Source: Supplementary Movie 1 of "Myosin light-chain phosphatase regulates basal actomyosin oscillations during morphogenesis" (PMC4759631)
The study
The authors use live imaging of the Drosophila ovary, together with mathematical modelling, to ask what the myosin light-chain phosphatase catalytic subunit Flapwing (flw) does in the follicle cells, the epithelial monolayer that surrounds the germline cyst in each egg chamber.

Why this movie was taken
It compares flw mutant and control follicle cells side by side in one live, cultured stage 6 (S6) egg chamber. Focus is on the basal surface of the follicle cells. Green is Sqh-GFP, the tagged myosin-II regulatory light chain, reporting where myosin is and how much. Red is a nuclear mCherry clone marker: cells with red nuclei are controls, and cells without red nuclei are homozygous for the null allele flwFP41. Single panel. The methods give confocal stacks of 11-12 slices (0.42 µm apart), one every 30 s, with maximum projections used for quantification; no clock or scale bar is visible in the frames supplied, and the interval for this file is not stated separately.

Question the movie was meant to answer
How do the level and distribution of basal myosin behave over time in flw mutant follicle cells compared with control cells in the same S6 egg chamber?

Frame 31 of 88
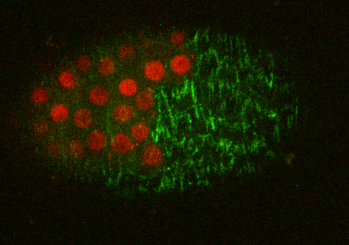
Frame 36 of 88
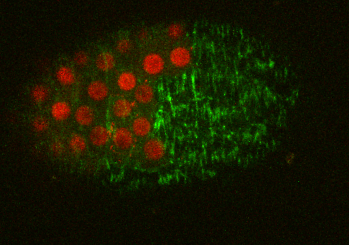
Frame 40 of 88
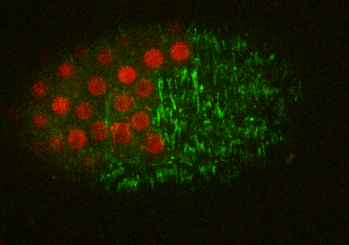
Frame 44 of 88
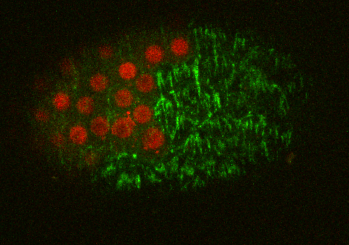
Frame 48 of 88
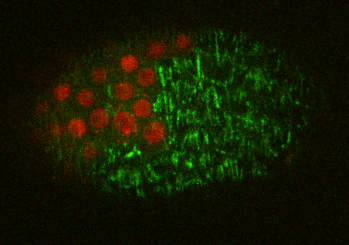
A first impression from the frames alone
Recurrent lengthwise Sqh-GFP line hugs one mutant-control interface. Frames: a thin myosin line runs across the usual circumferential direction below this cell in frames 29-38, then is lost. It returns as a smooth curve around the same cell in about frames 79-87, breaking and re-forming. Circumferential stretches of the clone edge carry ordinary bundles, so this line differs in orientation. Established: supracellular myosin cables can form where cells of different contractility or identity meet. Inference: a basal interface cable may form because of the Flw mismatch, and only where the border crosses the bundle direction. The line's identity is unproven without a membrane marker.

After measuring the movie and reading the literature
Myosin line at clone edge, perhaps ordinary
A thin lengthwise myosin line does appear where a normal cell meets mutant cells; weaker lines of the same direction run through the whole mutant patch, so it is probably an ordinary mutant cell edge, though a mild extra build-up at the border cannot be ruled out.

The decisive tests cannot be run on these files: there is no membrane marker, z-stack or laser cut for this border. Whether the line is a cell edge, and whether it bears tension, is therefore inferred.

In this rotating stage 6 egg chamber, basal myosin bundles in flw-null follicle cells run around the circumference. The first reader saw a thin line running lengthwise beneath the control cell at the corner of the clone. It is real. In frames 29-38 it is smoother than the 90th percentile of mutant tiles in 9 of 10 frames, though bright by that standard in only 2 of 10, and it lies where the control cell's red haze ends. It does not simply vanish and return: a ridge stays at that distance throughout, fluctuating in strength. In frames 79-87 it is bright in 7 of 9 frames but unusually continuous in only 2 of 9.

It is not unique to the border. Lengthwise lines and rows fill the clone at about one-cell spacing, while control tissue has almost none. Fig. 2g-i shows the same rows in a fixed flw clone with no cable along the border. The live S10 mosaic shows no obvious line.

Several measurements nevertheless go against a wholly ordinary reading. The lower border segment outscores both inner mutant rows in 41 of 48 testable frames, and a second segment of the same orientation does so in 31 of 48: 22 of 24 early, 9 of 24 later. No co-moving mutant tile to the right matches the lower segment after frame 50. In the S6 Lifeact movie, one border stretch is brighter than three mutant-mutant edges in 2 of 3 frames. These are serial frames from one egg chamber, and bright pulsing mutant cells sit directly beneath the lower segment. Brightness normalisation weakens the excess without removing it.

The best explanation remains an ordinary front/back edge of flw-null cells, made conspicuous by a dark control neighbour and locally bright mutant cells. The nearest precedent opened is integrin-mutant follicle cells, whose basal edge F-actin rises whatever the neighbour (PMC7263567). A modest true interface enrichment is the live alternative, at about one in five; its cause, contractile mismatch, is untested, and the claim that lines form only at the border is contradicted. The source text does not describe a border line. Orientation-matched edge measurements with a membrane marker across several clones would decide it.

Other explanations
1. Mild real enrichment at flw/control edges caused by contractile mismatch: about 22%. For: 41/48 frames (lower), 22/24 early frames (upper), Movie 9 border peak-minus-median 87, 100, 58 against mutant-mutant 64-78, 45-69, 52-63. Against: upper segment 9/24 later, Movie 9 tie in 1/3 frames, no cable in Fig. 2h. Cause untested. The narrower claim 'only at the border' is contradicted by the inner rows.
2. Bright pulsing mutant cells at this corner account for all of the excess, whatever the edge is: about 11%. For: bright star- and Y-shaped accumulations just below in 62-87; score fluctuates 7-19; up to 9% of tiles match after normalisation. Against: normalised score still in the upper tail.
3. Pure projection/rim artefact: about 5%. For: first appears at the tilted rim. Against: a ridge persists well inside the field.

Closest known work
Nearest opened: PMC7263567 (passages): mys (integrin) mutant follicle cells have raised F-actin at basal edges whether neighbours are control or mutant. Same tissue and surface; differs in gene, F-actin instead of Sqh, S9-10. Left as new: only a possible modest myosin excess at lengthwise flw/control edges.
PMC5282066 (passages): actin and active myosin enriched at wild-type/misspecified interfaces in imaginal discs. Same: mosaic interface enrichment. Differs: fate mismatch, tissue, and interface-specificity quantified.
PMC5720821 (passages): aligned, moving basal Myo-II in rotating follicle cells and small fat2 clones; no border cable in the passages read.
PMC5399299 (passages): S9-10 MyoII mainly medio-basal, Rho1 activity near basal junctions.
PMC7174421 (passages): circumferential supracellular network at S9-10B; opposite orientation.
PMC9576270 (abstract only): leading-edge protrusions induced by Fat2 of the cell ahead; possible source of lengthwise edge lines.
PMC10357031 (abstract only): interfacial myosin at aberrant wing-disc clones.

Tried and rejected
1. Horizontal-ridge scan: rows at ~20 and ~41 px, but counts bundle tips; replaced by oriented filters.
2. Oriented-line hit fractions: interface 0.17-0.37, next row 0.11-0.30, deep mutant 0.15-0.19, control 0.012-0.021; bands mix edge and interior.
3. Nucleus-centred arcs against the best arc per cell-sized mutant block: share of blocks matching or beating the interface score 86% (29-38), 61% (39-50), 7% (51-62), 3% (63-78), 0% (79-87); for continuity 24, 4, 10, 10, 41%.
4. My first reading that the upper segment shows little excess was too strong: per-frame counts give 22/24 in frames 1-24, then 9/24.
5. My first reading of Movie 9 as equal by eye was also too strong: border F-actin is higher in 2 of 3 frames (hand-traced, 1 border stretch, 3 edges per frame).

